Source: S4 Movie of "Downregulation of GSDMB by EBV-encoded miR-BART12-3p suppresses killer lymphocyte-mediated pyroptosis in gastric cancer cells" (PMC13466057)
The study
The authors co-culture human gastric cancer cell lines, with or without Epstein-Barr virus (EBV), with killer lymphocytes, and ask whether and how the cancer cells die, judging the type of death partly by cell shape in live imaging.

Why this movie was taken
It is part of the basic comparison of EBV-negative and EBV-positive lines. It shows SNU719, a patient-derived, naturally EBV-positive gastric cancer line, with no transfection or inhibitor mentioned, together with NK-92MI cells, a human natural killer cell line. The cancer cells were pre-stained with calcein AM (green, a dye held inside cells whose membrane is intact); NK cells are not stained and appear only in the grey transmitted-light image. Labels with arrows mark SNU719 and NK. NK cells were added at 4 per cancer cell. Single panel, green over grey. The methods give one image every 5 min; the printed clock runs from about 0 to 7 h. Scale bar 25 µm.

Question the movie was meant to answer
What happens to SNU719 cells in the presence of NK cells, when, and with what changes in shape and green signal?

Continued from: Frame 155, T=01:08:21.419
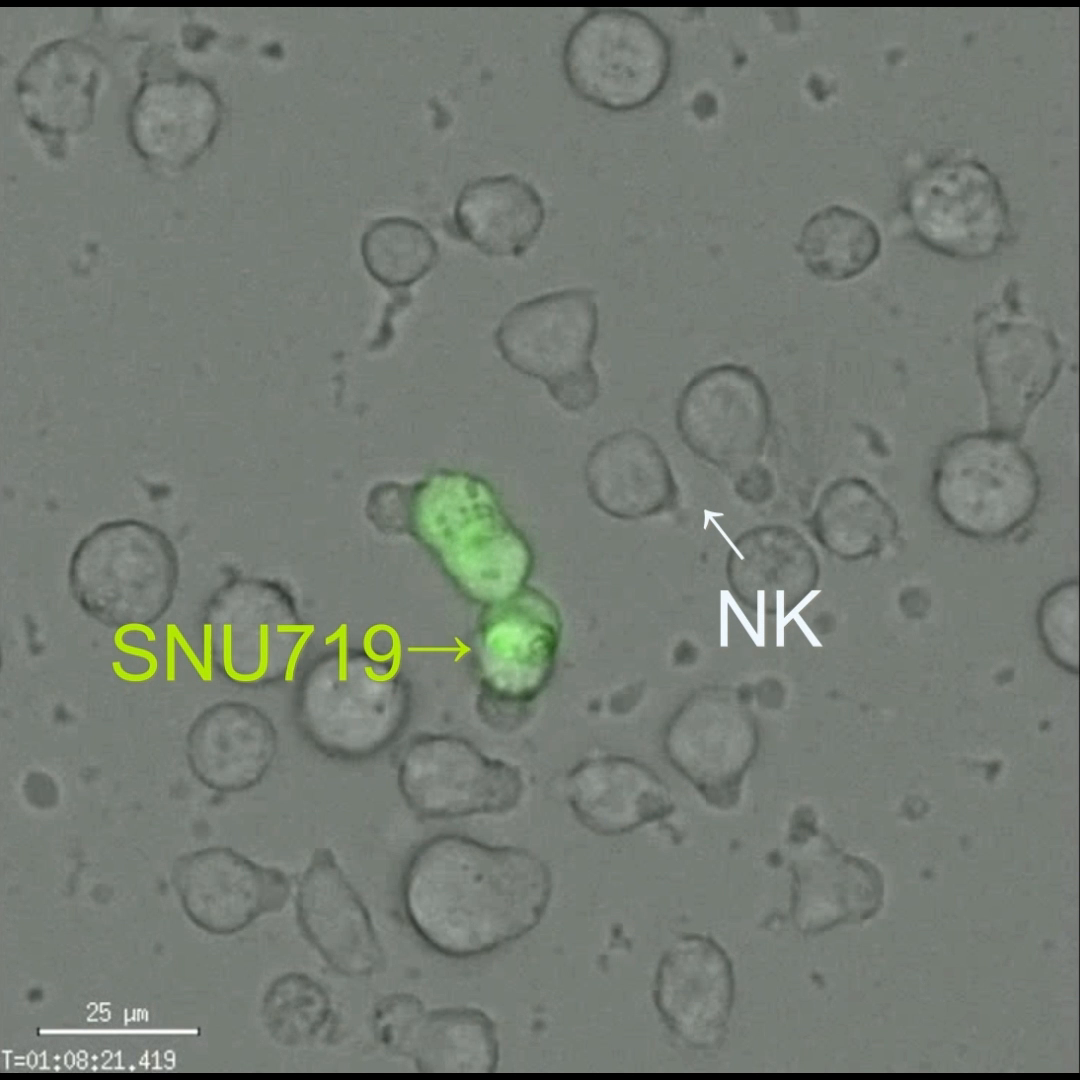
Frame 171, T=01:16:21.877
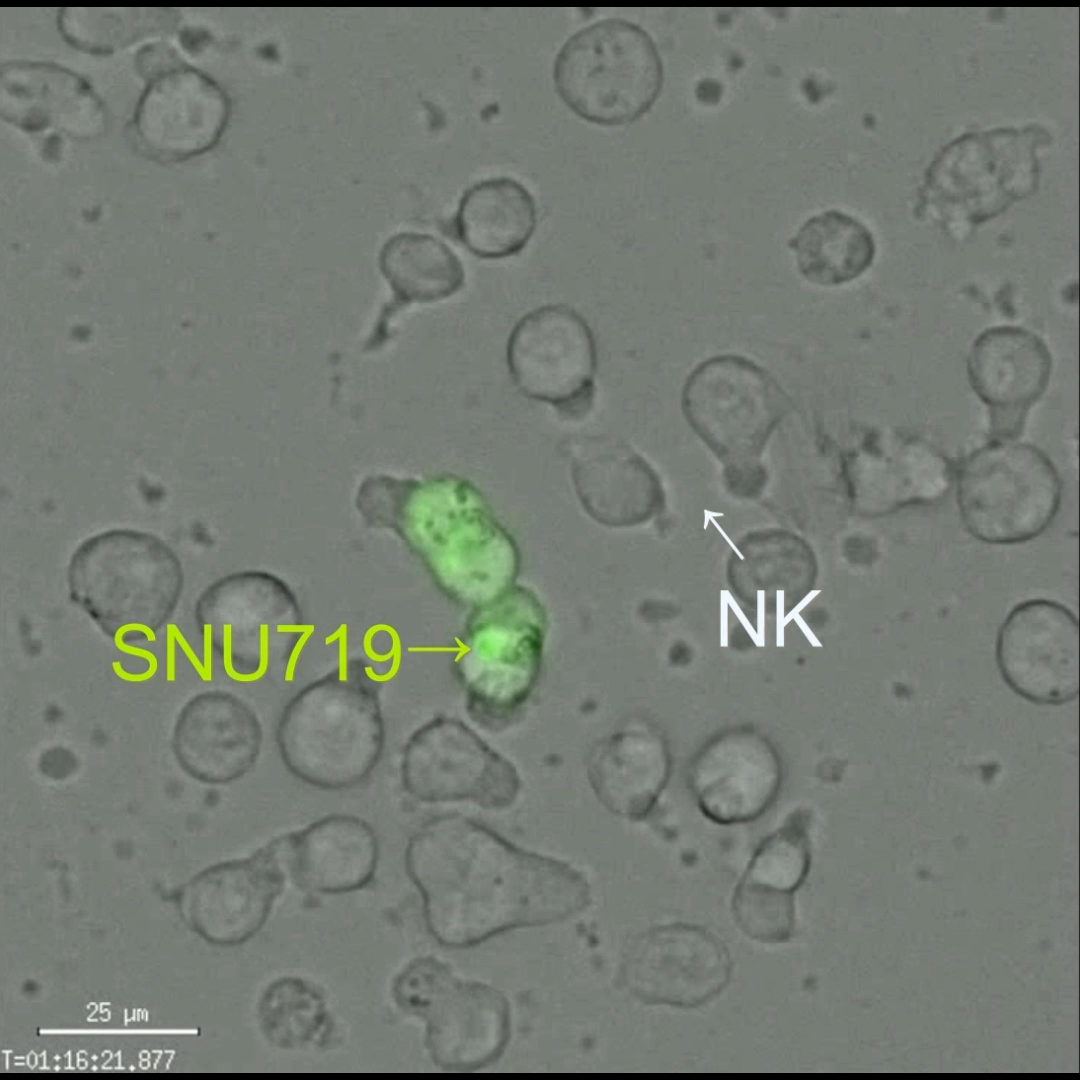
All four SNU719 cells are still alive by calcein at 76 minutes, with no balloon, bleb or sudden dye loss, so neither lytic nor apoptotic death has become visible. The dark spots in the uppermost cell persist across successive time points, which favours real vesicles or vacuoles that exclude the dye over a passing focus effect; whether they reflect stress is unknown. The lowest cell remains mottled beside its overlap.

The small body on the uppermost cell has stretched outward from a near-sphere while staying attached. Such shape changes make inert debris less likely; it may be a small cell or a cell fragment, but its identity is still unproven. The cap on the lowest cell also remains.

The nearby NK cell ruffled, then became wedge-shaped, yet a gap still separates it from the cap. Other unstained cells remodel strongly: a large rounded one has extended a broad protrusion, and one ruffled cell now abuts another unstained cell. Motility and contact among presumed NK cells continue without a clear synapse on a cancer cell.

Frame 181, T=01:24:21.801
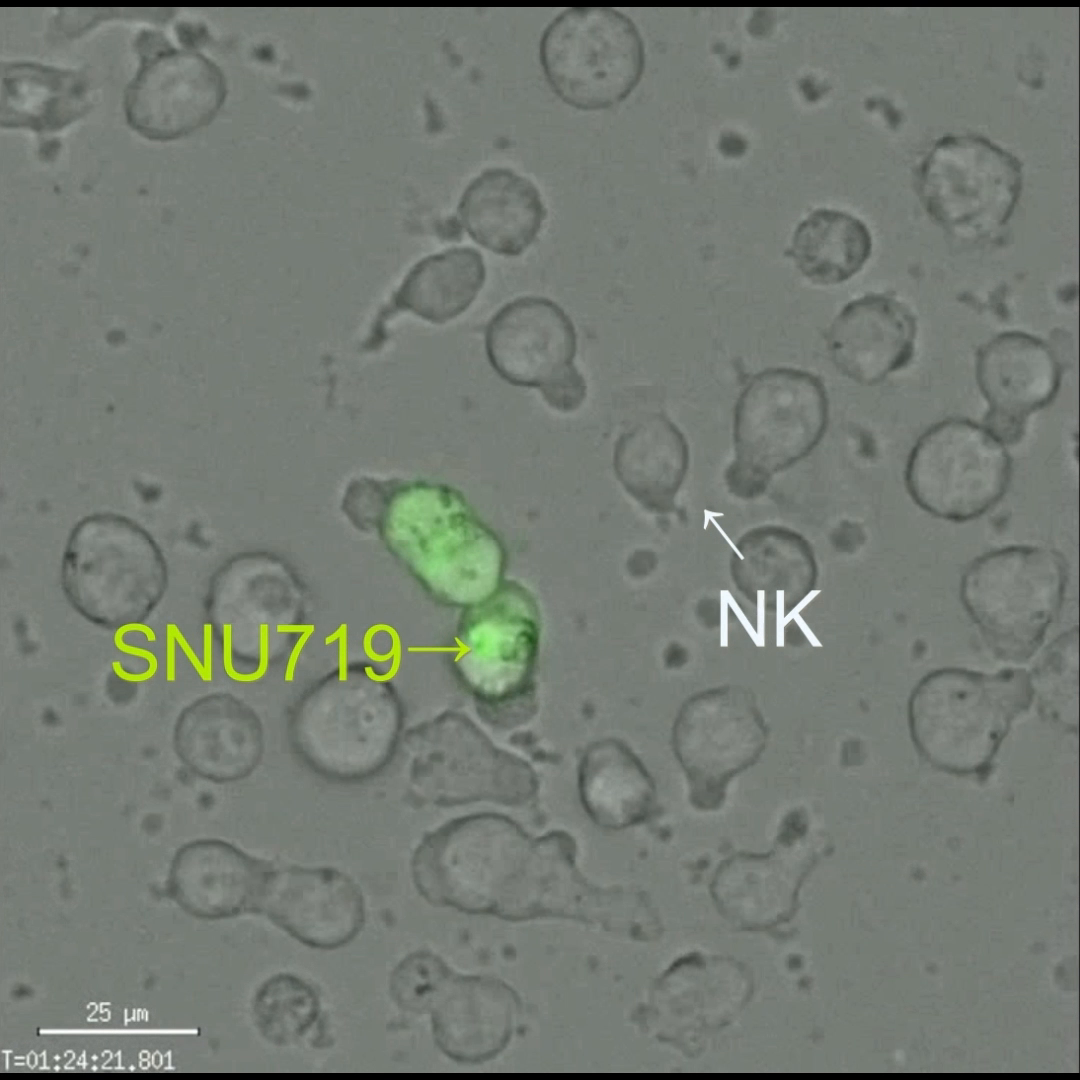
All four SNU719 cells still hold calcein inside intact outlines at 84 minutes, with no bleb, balloon or clear shrinkage, so no killing is visible. The vacuole-like spots in the uppermost cell remain without spreading or any loss of dye, which argues against their being an early step of rapid lysis.

The cap on the lowest cell now stands out slightly more as a smooth, rounded body. It lacks calcein, so it is unlikely to be a bleb open to that cell's cytoplasm; a small attached cell or fragment fits better. The nearby NK cell has turned from a smooth wedge into a flatter, ruffled shape, with one corner close to the cap but no broad contact with the cancer cell.

The large unstained cell has drawn its broad protrusion into a long, narrow extension and pushed out a side lobe, while a previously ruffled cell has rounded up. Actomyosin remodelling probably drives both changes. Two other unstained cells now adhere broadly to each other, so contact among presumed NK cells continues without visible attack on SNU719.

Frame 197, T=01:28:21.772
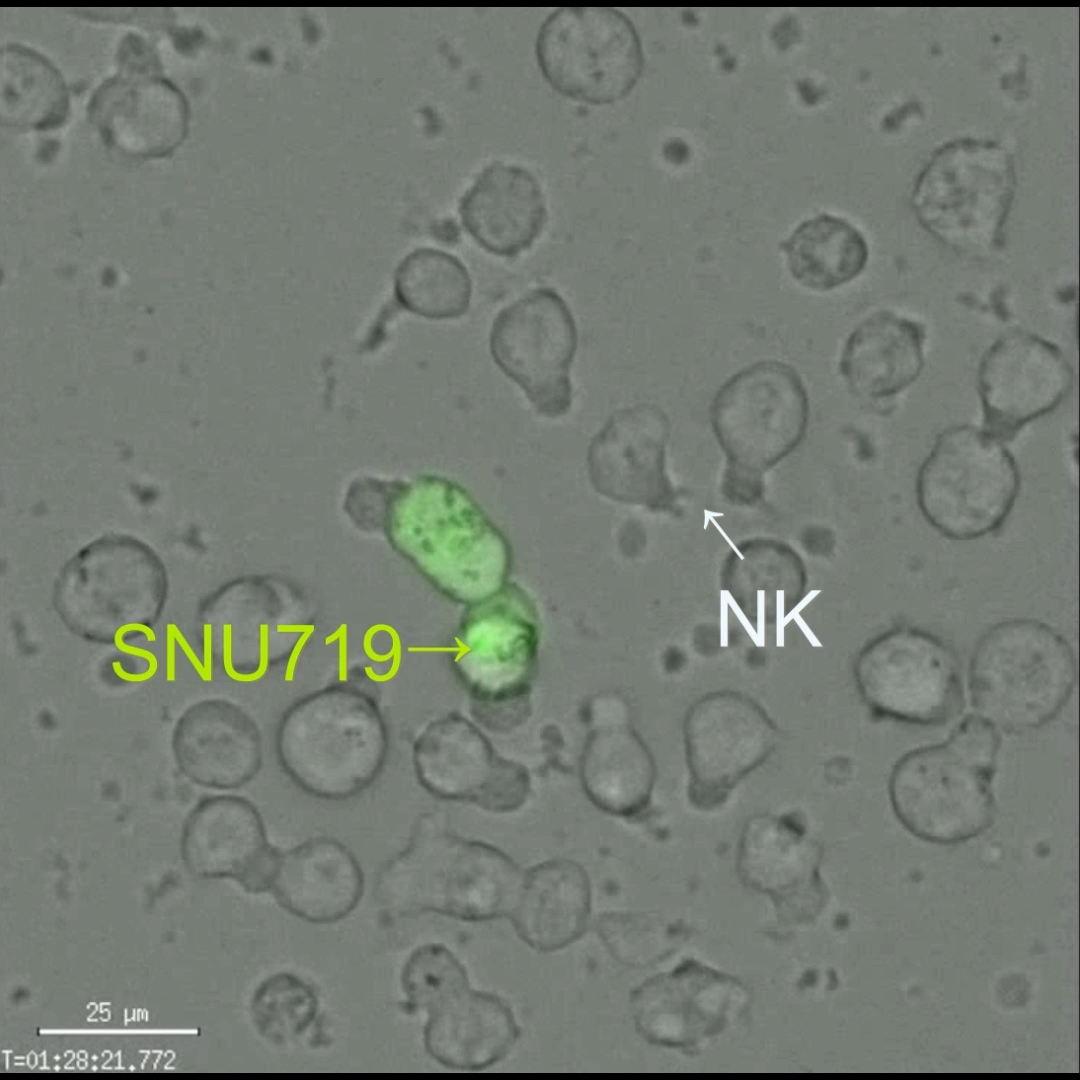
The SNU719 cells still show no killing at 88 minutes: all four retain calcein, without ballooning, blebbing or abrupt dye loss. In the uppermost cell, the dye-excluding spots now look more scattered. Vesicles may have moved, or the cell may have rotated; with dye retained, this does not show membrane damage. The boundary with its neighbour is fainter, probably from tighter overlap or a focus shift, since fusion cannot be inferred.

The nearby NK cell has contracted from a flat, ruffled form into a rounded body with one blunt lobe, probably through cortical actomyosin. It still lacks broad contact with the cancer cell, while the cap remains attached there.

The large unstained "cell" now resolves into a spread cell touching a rounder one, so my earlier single-cell reading may have hidden two overlapping cells, though division is not excluded. The broadly joined pair is again linked by a short, narrow neck. These two cells were already separate and touching at their tips by about 0:24, so repeated adhesion between neighbours fits better than a new division.

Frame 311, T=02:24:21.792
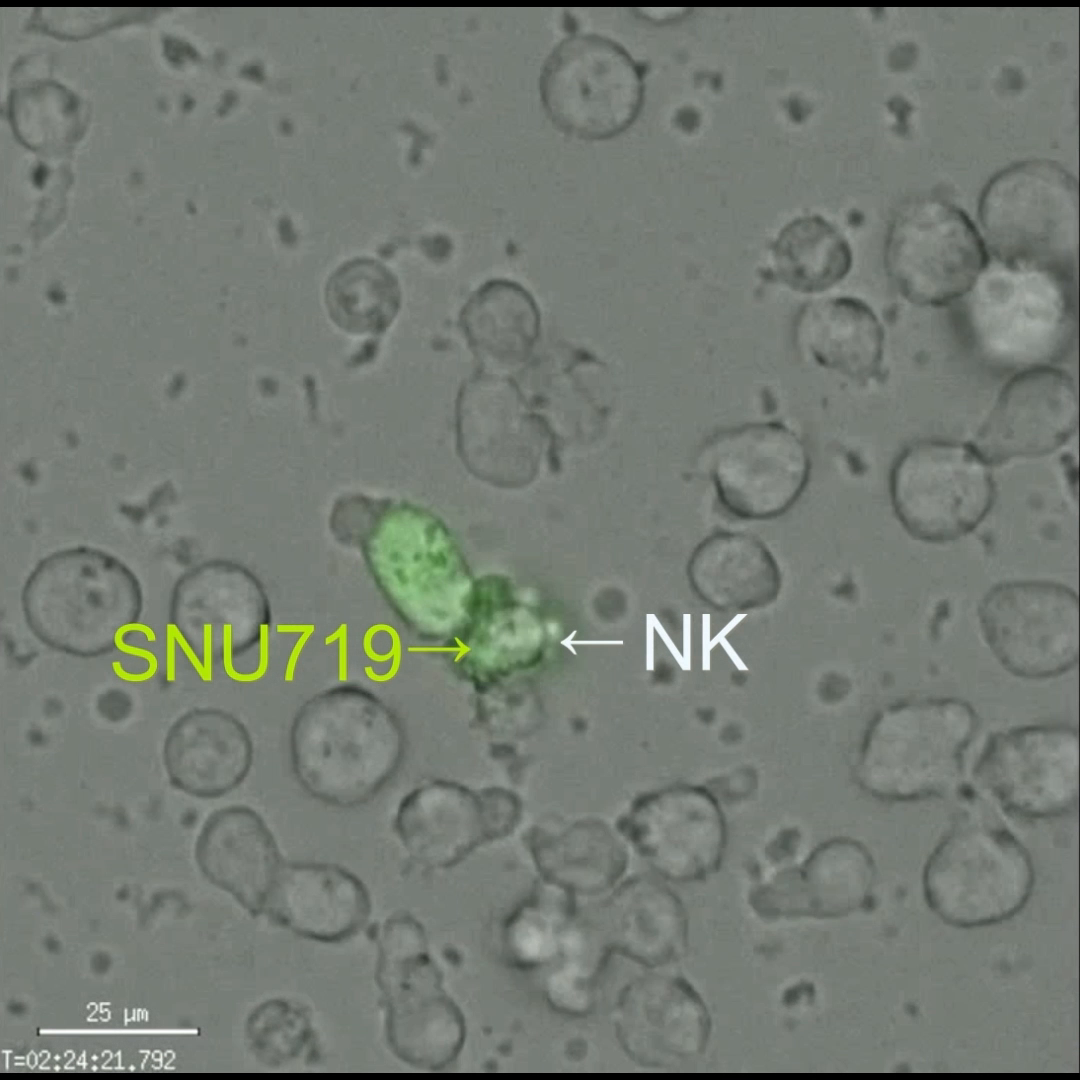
The NK cells have made the sustained contact missing earlier, and the lower SNU719 pair is now dying. The labelled NK cell, not the one I had been watching near the cap, stretched toward the chain by about 1:40 and lay over the lower pair by 1:44. By 1:56 an unstained cell of similar size, almost certainly the same one, had rounded up on the pair's far side, so it seems to have crossed its targets. About 20 minutes after first contact, by 2:04, the cancer cells' smooth outlines had become lumpy; by 2:16 calcein-containing blebs projected from them, and they are now a ragged, blebbed cluster.

Blebs that still hold dye favour apoptosis, probably through granzymes or death receptors activating caspases, which make actomyosin squeeze the cortex. Calcein has become patchy, but the pair's total stays at roughly 0.5–0.6 of the living upper pair's throughout, as before contact, so the dye is mainly redistributed and neither cell has emptied. The pale rounded body beside the blebs at 2:16 can be followed back to the NK cell, so it is probably not a dye-poor balloon.

The upper pair, without a clear new NK contact, remains smooth and calcein-filled, which suggests local, contact-dependent killing.

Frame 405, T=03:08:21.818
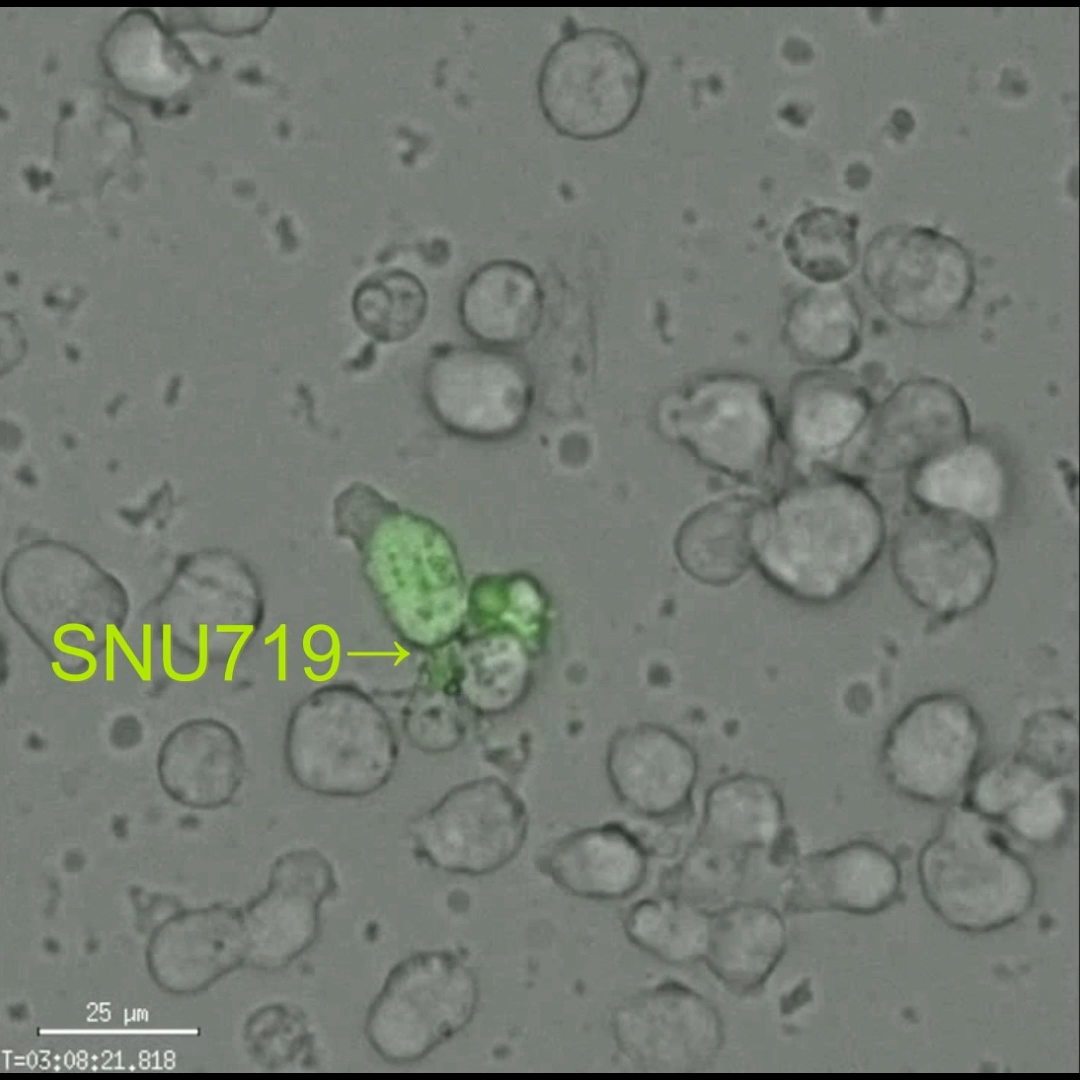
The dying lower SNU719 pair breaks into small, rounded fragments, consistent with late apoptosis after NK contact. By about 2:32 the ragged mass has resolved into a cluster of beads a few micrometres wide, and many still hold bright calcein. Sealed, dye-holding pieces look like apoptotic bodies, which caspase-driven actomyosin contraction typically pinches off. No smooth lower cell remains, yet the pair's total calcein at 2:32 is still about 0.6 of the upper pair's, as before death, so both cells probably fragmented without emptying. A pale, granular body persists among the fragments. It changes sides, and turns from speckled to smooth and rounded by 3:00, which fits the attacking NK cell moving under adherent debris better than a corpse. A smaller unstained body lies about where the cap was and is probably the same object.

The bright cluster drifts away from the upper pair until 3:00, then jumps nearly 20 µm within four minutes to lie beside it, probably carried by that motile cell.

The upper pair stays smooth, vacuolated and calcein-filled, so its neighbours' death has not spread to it. Its attached unstained body has lengthened without visible damage to the pair. Away from the targets, unstained cells gather into a clump, as NK-92 cells commonly do in culture [PMC11555828].

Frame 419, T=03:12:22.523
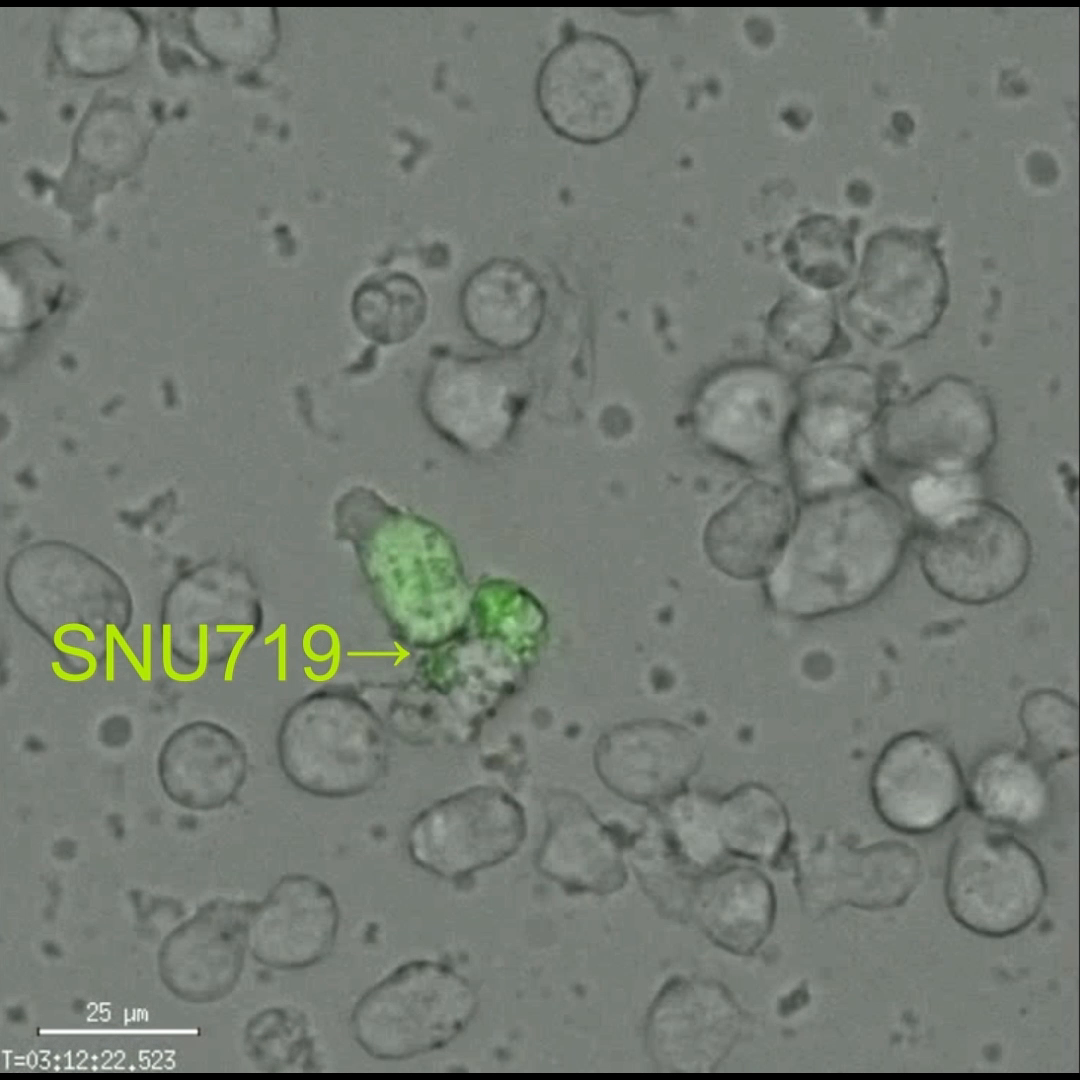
The remains of the lower SNU719 pair continue to change while the upper pair stays alive by calcein. Within four minutes, the pale granular body among the fragments has lost its smooth, round outline and become ragged and speckled, and the smaller pale body beside it has become less distinct. The larger body moved and rounded up like a live cell minutes ago, so an NK cell flattening or ruffling under debris is the likelier reading; a collapsing corpse in secondary necrosis could look similar. The smaller one appears to be the cap that lay against the lowest cancer cell long before it died, so it says little about how the pair died.

The brightest fragments now look more like one compact, rounded body and still hold calcein, so at least some remnants remain sealed; they have probably shifted together rather than fused.

The upper pair keeps its smooth outline and vacuole-like spots, and its attached unstained body has hardly changed. Away from the targets, NK cells still move within their clumps: one has drawn in its lobe while a larger neighbour has become more angular, consistent with continued motility and adhesion.

